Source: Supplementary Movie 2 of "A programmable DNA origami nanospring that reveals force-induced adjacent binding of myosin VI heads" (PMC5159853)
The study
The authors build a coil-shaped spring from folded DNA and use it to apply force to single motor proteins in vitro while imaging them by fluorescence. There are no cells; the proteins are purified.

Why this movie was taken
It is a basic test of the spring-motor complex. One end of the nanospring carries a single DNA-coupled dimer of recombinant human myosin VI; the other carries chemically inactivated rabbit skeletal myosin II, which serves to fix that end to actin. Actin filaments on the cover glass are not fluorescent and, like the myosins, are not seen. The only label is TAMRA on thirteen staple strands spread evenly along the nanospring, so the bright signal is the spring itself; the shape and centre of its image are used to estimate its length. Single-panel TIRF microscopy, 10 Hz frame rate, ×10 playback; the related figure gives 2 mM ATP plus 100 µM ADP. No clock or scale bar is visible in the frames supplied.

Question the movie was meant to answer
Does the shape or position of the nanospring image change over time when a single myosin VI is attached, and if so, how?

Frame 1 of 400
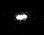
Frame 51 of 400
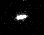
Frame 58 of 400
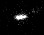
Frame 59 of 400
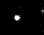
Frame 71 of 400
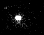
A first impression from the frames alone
Repeated slow one-sided stretching and abrupt recoil of the spring. The TAMRA image lengthens over seconds at one end, collapses to a compact spot at the other end within one or two frames (58-59, 140-141, 220-222, 356-358), then lengthens again in the same direction. The asymmetry in speed and the fixed direction fit one polar motor walking along a track, letting go, and rebinding because its anchor keeps it near actin. This answers the question the movie was made for. The role of the motor is inferred, because motor and actin are unseen.

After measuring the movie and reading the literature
DNA spring slowly stretches, then snaps back
A fluorescent DNA spring carrying one motor protein snapped back within 0.1-0.2 s in 4 of 4 recoils and then lengthened again over seconds in the same direction, which is what the paper made this movie to show and already plots.

What could not be tested comes first: no supplied movie lacks ATP or myosin VI, and in this movie motor and actin are dark. The motor's role rests on the sister movie and the paper.

The observation is right. On this one spring, the motor-side edge falls by 4-7 px in 4 of 4 recoils, at frames 58-59, 140-141, 220-222 and 356-358. Two take one frame interval and two take two, at 10 Hz. Frame-to-frame noise is about 0.4 px. All 4 re-stretches go to the same side over seconds, after about a second as a compact spot; the last is cut off. There are no duplicated frames. The images are clipped, so sizes are approximate.

Several measurements are untidy. Stretching slows in the last third of all 4 stretches, but steadily in only 2 of 4. In the second cycle the edge creeps back before release, from 4.0 to 2.7 px on average. The anchored edge shifts about 1.4-1.5 px outward when the spring is compact, slightly more than the simplest fixed-end model gives but less than for a coil centred on the anchor. A partial drop at frame 348 precedes the last recoil.

The interpretation, a polar motor walking, stalling, letting go and rebinding, is supported. In Supplementary Movie 5 the red dot on myosin VI sits at the moving end and jumps with the spring in 2 of 2 recoils, by about 9 and 11 px, while the far edge shifts 2 and 3.5 px. The first of these recoils passes through about three intermediate frames, and the red signal is weak just after it. Fig. 3c reports the same agreement of dot and spring. The reader's refuting case, a labelled motor at the still end, is not met.

Nothing in the main finding is new. The paper states the stretch, stall, detachment and return, 'repeatedly observed', and Fig. 2d,e plots four recoils at times matching this movie. Figs 3 and 4 and Supplementary Figs 4, 6 and 7 use the same assay. The same cycle was later shown for kinesin-3 on a nanospring (PMC13016605) and for kinesins on a DNA tensiometer (PMC13384492).

The loose thread is the drop at frame 348, roughly 200 nm on an inferred scale, seen before 1 of 4 recoils and uncommented in Fig. 2e. It resembles the partial slips reported for kinesins, but one event in a clipped movie cannot establish slip and recapture. Verdict: real, correctly read, and the paper's own plotted result.

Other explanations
Thermal motion or non-specific sticking of the free end: predicts variable direction; against it 4 of 4 stretches to one side and the labelled motor at the moving end in 2 of 2 recoils in s7. Not excluded by an ATP-free control. About 0.02. | Anchor end slips or releases: would collapse toward the motor end; against it 4 of 4 compact spots lie at the anchored site (along-axis -3.9 to -4.4 px). For a small slip: the 1.4-1.5 px edge shift slightly exceeds the simplest fixed-end model. About 0.01 for full release. | Bleaching, blinking, focus or edited frames: no duplicates; length returns after each of 4 recoils, so dyes are not lost. Clipped intensity follows length (r = 0.97), as saturation predicts. Under 0.01. | More than one myosin VI engaged: could explain the partial drop at 348; the one-handle design gave only single-step bleaching (Supplementary Fig. 7c), though this spring itself was not tested. About 0.02.

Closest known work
PMC5159853 (source, opened): the same movie and same reading, plotted in Fig. 2d,e; nothing in the main finding is left as new. | PMC13016605 (opened, passages): KIF1A on a nanospring; same repeated stretch, stall, detach and retract, with step-back events mentioned; different motor and track. | PMC13384492 (opened, passages): kinesins on a DNA tensiometer; same ramp, stall and fall to baseline, plus partial slips followed by a new ramp. Differs in motor and tether; the drop at 348 is held and then released rather than followed by a new ramp. | PMC3601099 (abstract only, not opened): myosin VI backward steps by leading-head detachment; single steps, not recoils.

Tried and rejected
Duplicated or spliced frames: none. Anchor slippage as cause of the edge shift: fixed-anchor models bracket it, but the simplest one alone falls short. Steady slowing in every stretch: rejected, only 2 of 4 slow through all thirds. Dips at 245, 277, 290, 377: 277 is mainly dimming with the motor edge still far out; the others are 1.4-2.1 px and recover in one to two frames, too few to interpret. Spike at 118-121: passing debris.

